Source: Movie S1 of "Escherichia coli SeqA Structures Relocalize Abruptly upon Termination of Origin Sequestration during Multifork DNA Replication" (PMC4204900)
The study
SeqA binds newly replicated, hemimethylated DNA behind replication forks and at the replication origin. The authors use fluorescently tagged SeqA to follow where new DNA is positioned in living, rapidly growing cells that carry two replicating chromosomes.

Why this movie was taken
It is the live-cell imaging record of strain SF128 (K-12 AB1157 background), in which seqA-yfp replaces the normal seqA gene and is expressed from its own promoter. Green is the SeqA-YFP signal; the grey image showing the cells appears to be differential interference contrast. It is a single panel, a wide field with many cells at different cell cycle stages. Cells from an exponential culture sit on an agarose pad with glucose-CAA medium at 28°C (doubling time about 66 min in culture). Widefield images were taken every 1 min; the paper describes a 40 min imaging period, but the file has 33 frames, so the exact span is unsure. No clock or scale bar is visible in the frames supplied.

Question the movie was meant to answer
Where is SeqA-YFP located within individual cells, and does its position, number of spots or brightness change over time?

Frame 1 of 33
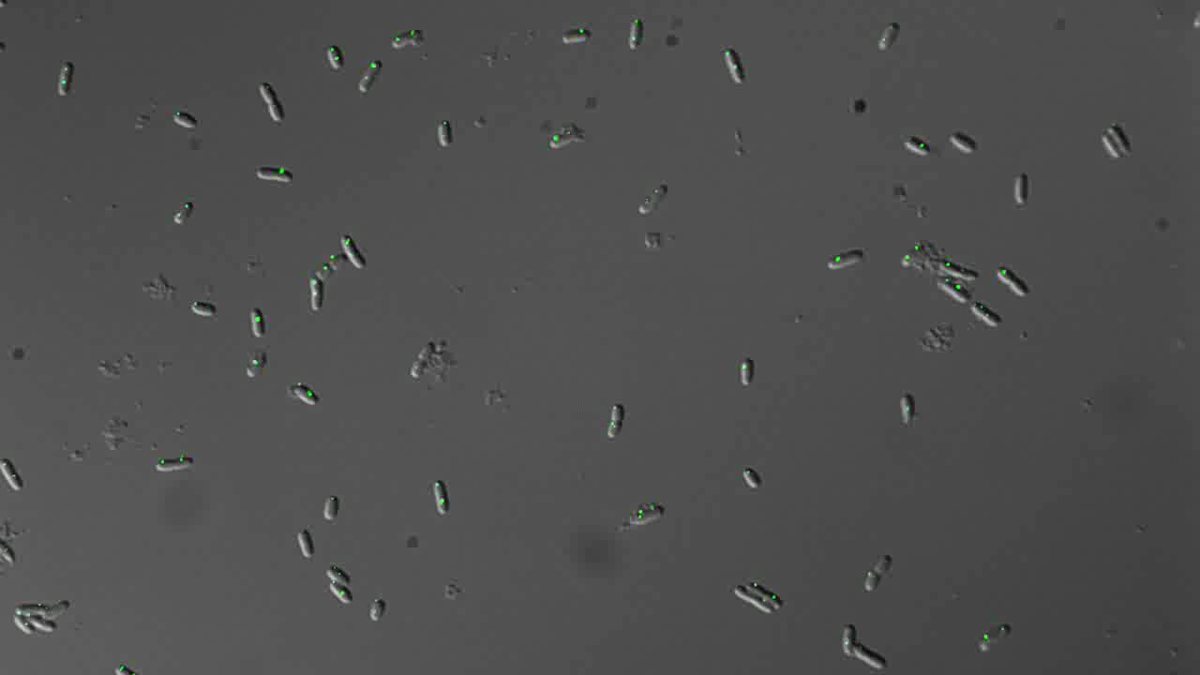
SeqA-YFP is concentrated in discrete foci rather than spread through the cytoplasm, as expected if many molecules gather on stretches of new DNA. In *E. coli*, Dam methylase marks adenines in GATC sites. Replication leaves each daughter duplex methylated only on its old strand until Dam catches up. SeqA binds this hemimethylated DNA, trailing the forks and temporarily blocking re-initiation at a newly copied origin, so a focus reports where recently replicated DNA lies. One focus may therefore combine several forks or sister duplexes, and foci cannot simply be counted as forks.

The rods range from short cells to longer, waisted ones that are probably near division, consistent with an unsynchronised population. In the close-up, several cells carry one bright focus, while two of the clustered cells show a bright spot with a fainter partner. Positions within the cell cannot be trusted yet: some foci lie at or beyond a cell's edge, so fluorescence and cell image are probably out of register here, enough to make a mid-cell focus look polar. Other rods show no detectable focus; they may be between replication rounds, or their SeqA may be too dim or out of focus. Spots in the ragged clump, perhaps lysed cells, are not reliable evidence of replication.

The coming frames will test whether foci hold position, move, split, merge or change brightness as replication proceeds.

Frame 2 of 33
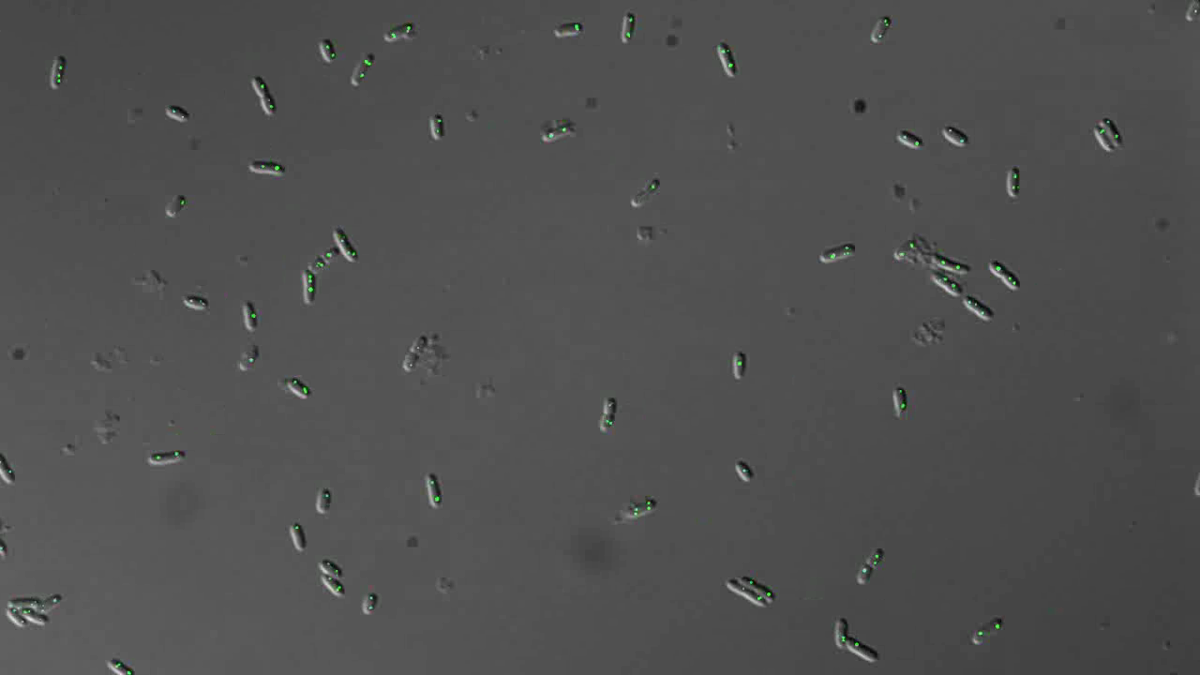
Many cells now show SeqA-YFP on newly copied DNA at several sites, but they probably did not all begin replicating within this interval. The rod above the cluster and the upright rod beside it had no detectable focus and now show two or three. The waisted cell had a focus in one half only and now has one there and two in the other. Unsynchronised cells would not initiate together, and one minute is too short for much new SeqA-YFP to be made and mature. Since the whole field also shifted, a change in focal plane is the likelier cause.

That weakens my earlier suggestion that focus-free cells might be between replication rounds; several had foci that were simply missed. With foci in both halves, the waisted cell probably carries two segregated chromosomes, each still replicating ahead of division. Closely paired spots could be separate forks or sister duplexes, but splitting cannot be claimed from this step.

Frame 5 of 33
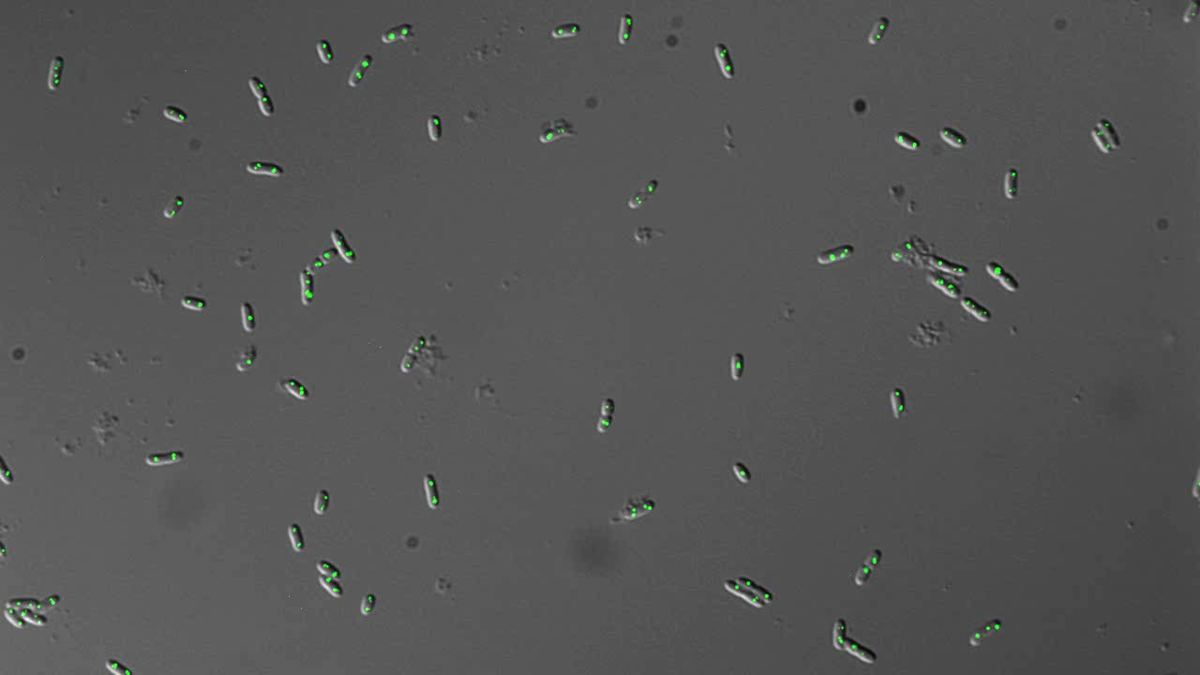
SeqA-YFP keeps marking the same regions of each cell over these three minutes, although at least part of the DNA it binds should be turning over. The isolated rod below the clump retains two foci, one toward each end, and both waisted cells keep signal in each half. In other work SeqA complexes trail the forks and always bind the newest DNA, typically covering about 100 kb (PMC7803763); estimates of how long DNA stays hemimethylated differ, and one paper gives 5–10 minutes (PMC3749930). SeqA is probably released as Dam methylates the older DNA and rebinds behind the moving forks, so a stable focus need not be a fixed set of molecules.

Within these regions the foci do rearrange. In the lower waisted cell, two spots in one half become an elongated patch, then a single spot. Neighbouring SeqA-bound tracts probably moved together, but overlap or blur could look the same, so this is not proof of fork merging. Foci also brightened across the field in one step, which favours focus or display changes over synchronous SeqA binding. Neither waisted cell visibly divides.

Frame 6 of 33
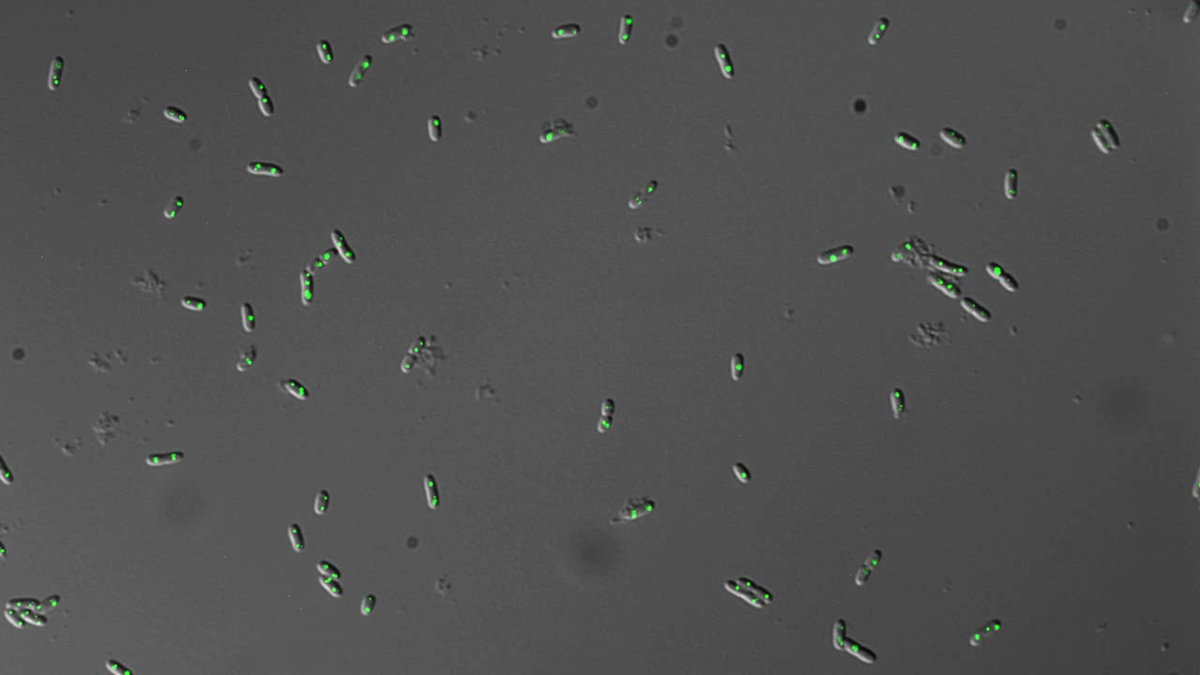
SeqA-YFP stays in the same part of each cell over this minute, while the foci there change in brightness and compactness, so new DNA probably jostles within a confined territory rather than travelling along the cell. In the isolated rod below the clump, the focus toward one end loosens into two small, dimmer spots while its partner stays compact. In the rod left of the clump, a close pair becomes a single spot. Sister duplexes or neighbouring forks moving apart and together could do this, but so could small movements in depth, and one step cannot establish splitting or merging.

Brightness does not change uniformly. The lower waisted cell and the lowest clustered cell dim, while the upper waisted cell keeps one strong focus and a faint one in its other half. Sister chromosomes usually initiate together, so that imbalance more likely reflects clustering or depth than replication in only one half. Neither waisted cell visibly divides.

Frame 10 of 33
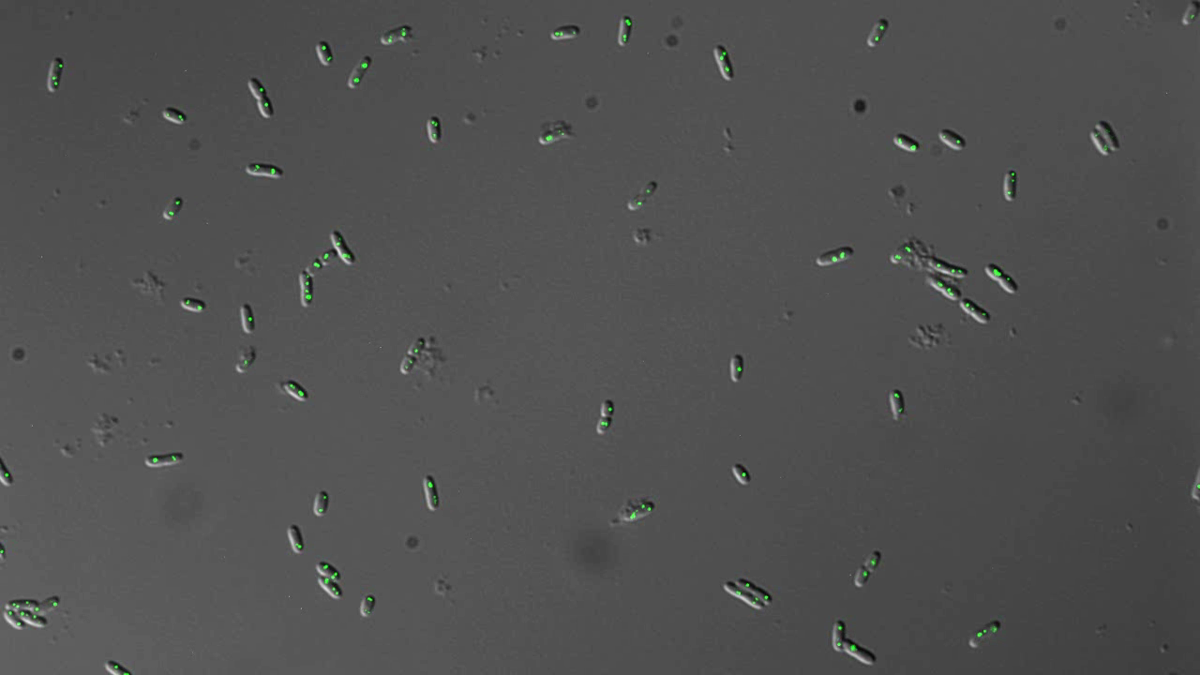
Most cells keep newly copied DNA in roughly the same territory over these four minutes, even though replication is probably moving on. At typical fork speeds at this temperature, a fork would copy very roughly 100 kb in this time, so SeqA-YFP has probably moved to newer DNA without its focus travelling far. The two short rods each retain one focus near mid-cell, and the isolated rod keeps two separated foci.

The rod left of the clump is different: its two foci draw steadily together around mid-cell, from about a third to just over a fifth of the cell's length. In other work replisomes move back to mid-cell as replication nears termination (PMC2288635), so these tracts may belong to forks late in a round, though only the convergence is visible here.

The dimming noted earlier was not lasting: signal in the lower waisted cell brightens, fades and returns, while the lowest clustered cell regains distinct foci. In the upper waisted cell, the weak focus opposite the strong one vanishes and reappears. Such reversible changes fit DNA moving through the focal plane or SeqA clusters loosening and tightening better than replication stopping and restarting. No cell visibly divides, and no lasting split is clear.

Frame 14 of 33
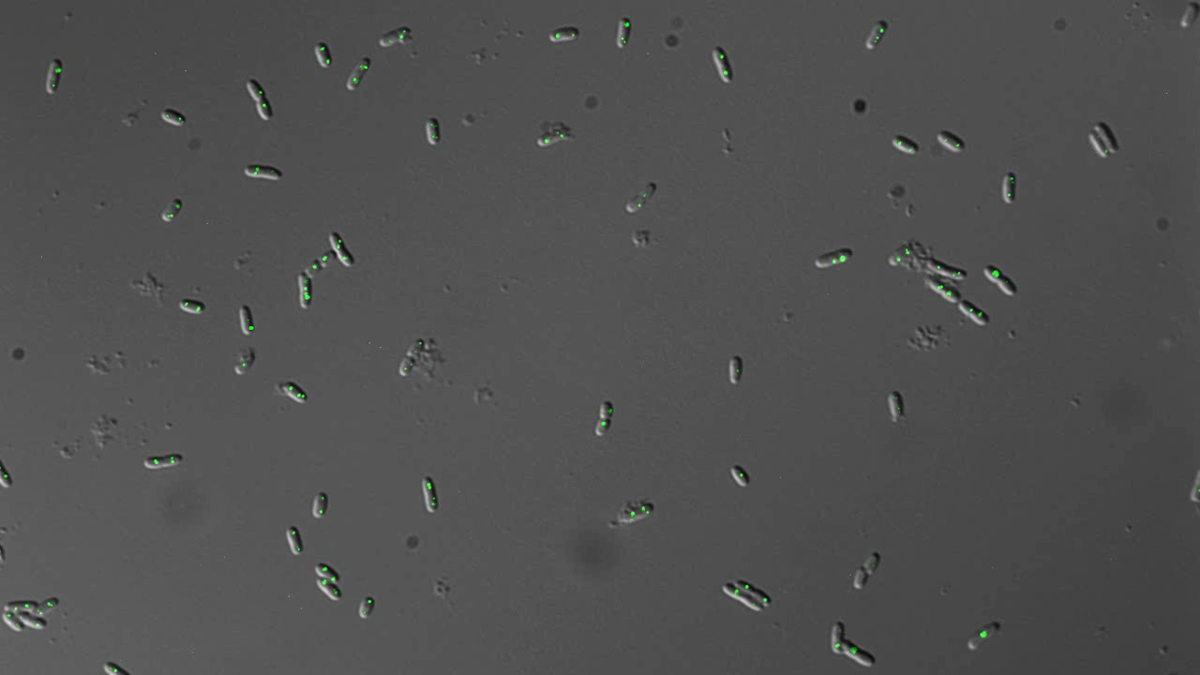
Newly copied DNA changes place abruptly in a short upright rod near the left-hand debris. Its single SeqA-YFP focus holds mid-cell until the last minute, when a compact focus appears about a quarter of the cell's length away, toward one end, with only a faint spot left at mid-cell. One tract may have moved, since separating sister loci can travel about 0.4 µm per minute (PMC3749930). The residual spot also allows a hand-over, with SeqA leaving one site and gathering at another, as would happen if a round ended at mid-cell and a new one began at an origin elsewhere. Later frames must decide.

Most other cells keep their territories. In the long rod standing apart near the debris, one of two widely spaced foci broadens and reopens into the close pair it had shown several times before; the next rod above and to its right does the same. That makes this fine structure reversible rather than the start of a lasting split. The rod left of the clump no longer brings its two foci closer, holding them around a fifth of its length apart. The isolated rod below the clump has almost no focus, the lower waisted cell has dimmed markedly, and a short rod's mid-cell focus is fading; signal is lower in many cells, so this does not show that replication ended.

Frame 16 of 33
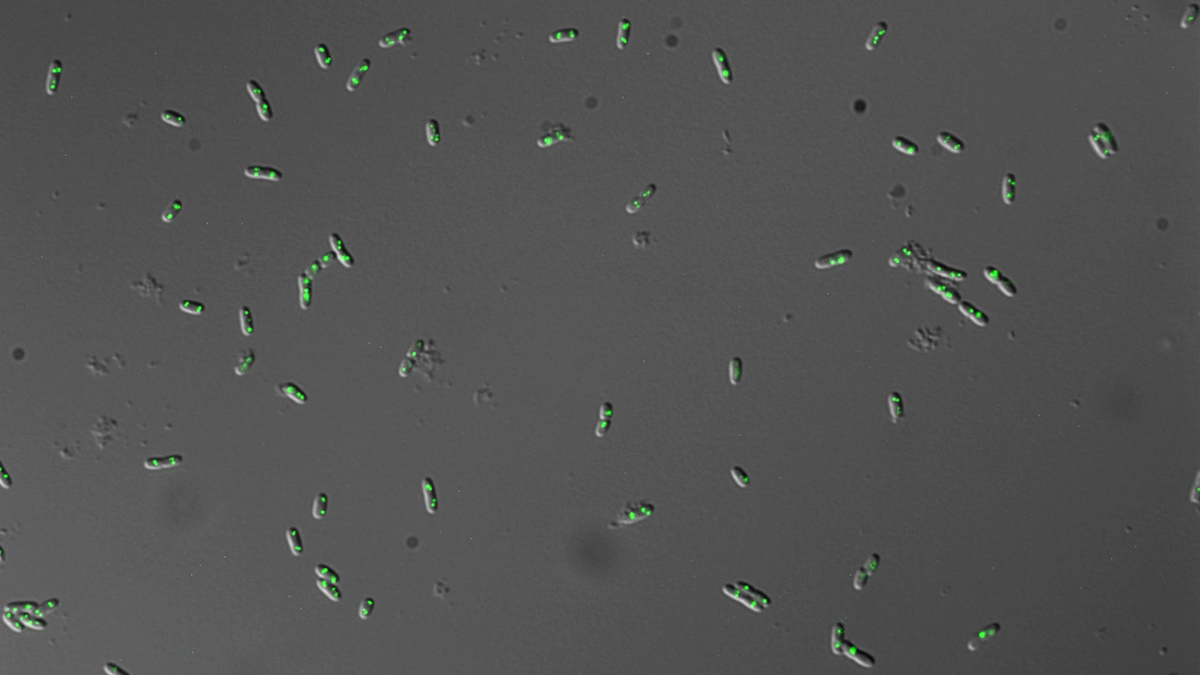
SeqA-YFP is being handed from mid-cell to new places in several short cells. The upright rod near the left-hand debris, which had one mid-cell focus, gains a second bright focus toward the opposite end, so each half now has one and only a faint spot remains between. The smallest rod, left of and below the isolated rod, also loses its mid-cell focus as a blurred one forms toward an end. The short rod above it loses its focus and shows a haze along the cell, as does the ragged cell below the upright rod. In other work replisomes return to mid-cell near termination and new ones assemble wherever the origins lie (PMC2288635). The end of one round, with SeqA released, followed by initiation at separated origins would fit, but one SeqA cluster splitting and its parts moving apart is also possible.

Most cells brighten together in the last minute, which unsynchronised initiation cannot explain; focus or display scaling probably exaggerates the haze, though neighbouring foci stay compact. The isolated rod shows foci again, and the side-by-side pair far to its upper right regains signal. The lower waisted cell regains only diffuse signal, which does not show active replication. In the long rod near the debris, the close pair opposite the single focus persists. No division is visible.

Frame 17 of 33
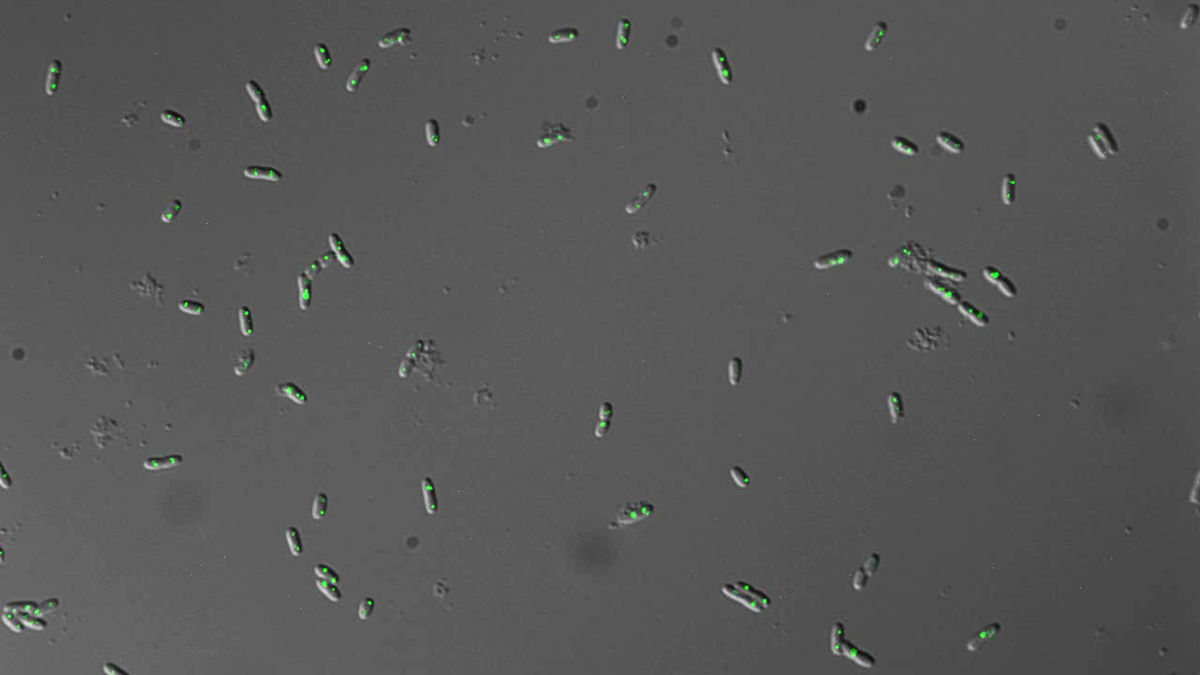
Newly copied DNA keeps its arrangement along the cells, while SeqA-YFP signal drops in many of them within a minute. The side-by-side pair and the lower waisted cell, which had just brightened, fade again. Unsynchronised cells would not all lose hemimethylated DNA or SeqA together, so this supports a focus or display effect rather than replication stopping.

The short upright rod near the left-hand debris keeps a focus toward each end and the faint spot between them, supporting several SeqA-bound sites over one travelling focus. The long rod below it keeps its close pair, and the formerly single focus opposite now looks elongated, perhaps two tracts. If that lasts, both halves may hold neighbouring sister duplexes or forks, as two chromosomes replicating in parallel would, but one frame cannot show a split. In the rod at the foot of the chain, one focus stays strong while its neighbour fades, so dimming is uneven and local clustering or depth probably contributes.

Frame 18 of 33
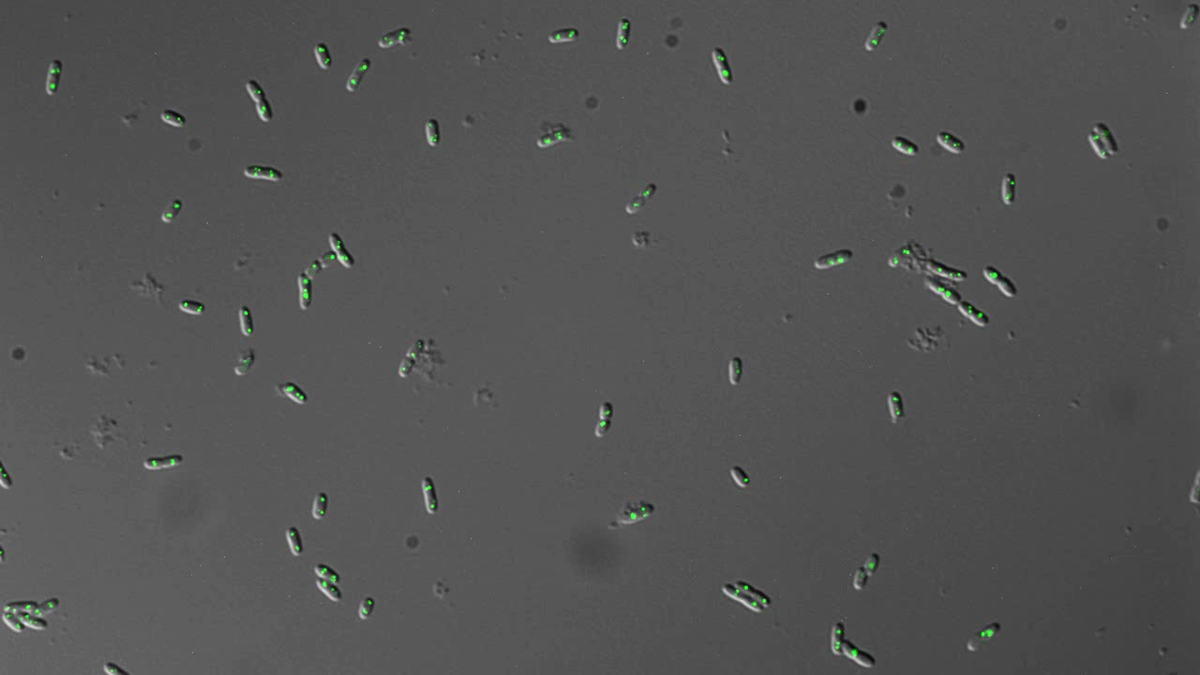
Newly copied DNA stays at the same places along each cell, but SeqA-YFP at those places is redistributed within a minute. In the long rod near the left-hand debris, the focus that had just elongated is still extended, and the close pair persists in the other half. Both halves now show matching SeqA structures spread partly across the cell's width. That strengthens the idea of two chromosomes replicating in parallel, each with neighbouring sister duplexes or forks, although two frames cannot establish a split.

The rod at the foot of the chain recovers the focus that had faded and shows a small spot between it and its strong neighbour, so the fading was not loss of new DNA. In a short rod further down, the weaker of two foci brightens while its partner weakens, without either moving far. Opposite changes within one cell cannot come from display scaling alone; depth, local clustering or SeqA turnover probably contributes. No cell visibly divides.

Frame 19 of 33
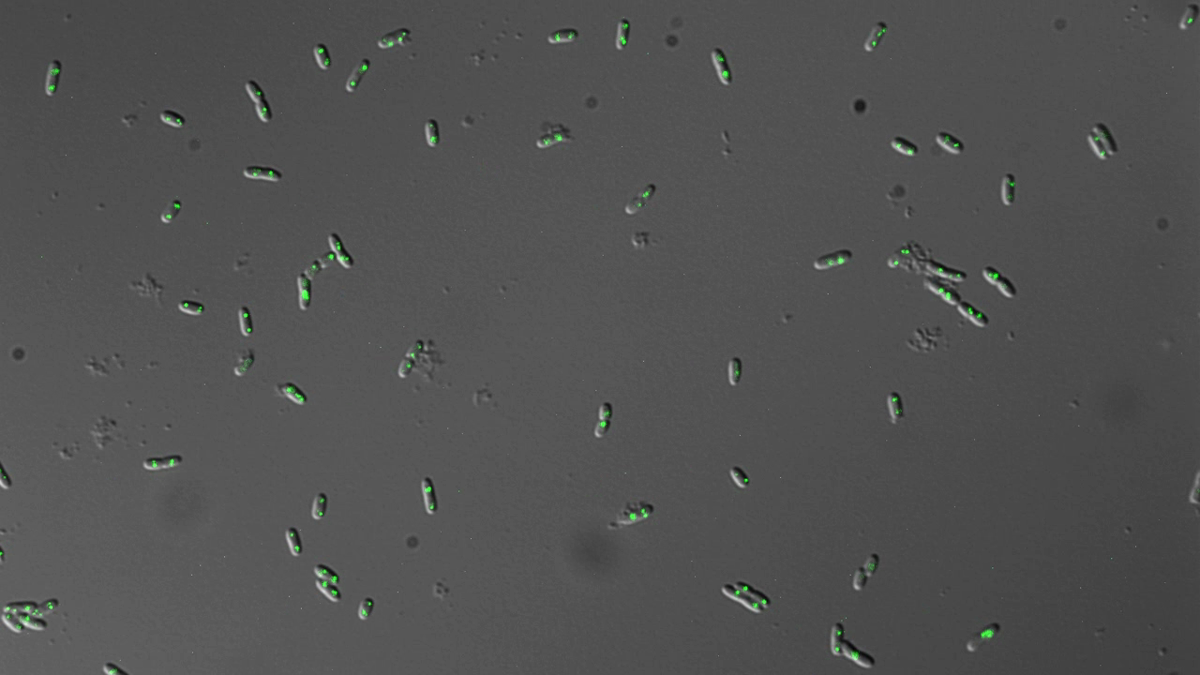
Newly copied DNA appears in the second half of the smallest rod, left of and below the isolated rod: its single SeqA-YFP focus toward one end is joined by a fainter one in the other half. This repeats what the upright rod near the left-hand debris did, and that rod still carries one focus in each half. Two cells ending with the same arrangement make chance detection less likely, and fit separated origins or sister regions being replicated in both halves. The short rod above the smallest one still has mostly diffuse signal around a weak mid-cell spot, and the ragged cell is diffuse too.

Elsewhere the rearrangement is local. Both halves of the long rod near the debris show paired SeqA-bound tracts, the elongated focus resolving into two spots across the cell's width. It fits two chromosomes replicating in parallel, each with neighbouring forks or sister duplexes, but earlier pairs in this cell closed again. In the rod at the foot of the chain, the focus that had just recovered spreads into a dim haze, while its strong neighbour enlarges and the small spot between them is no longer separate. The rod with debris at its pole shows the reverse of splitting, as two nearby spots blur into one patch.

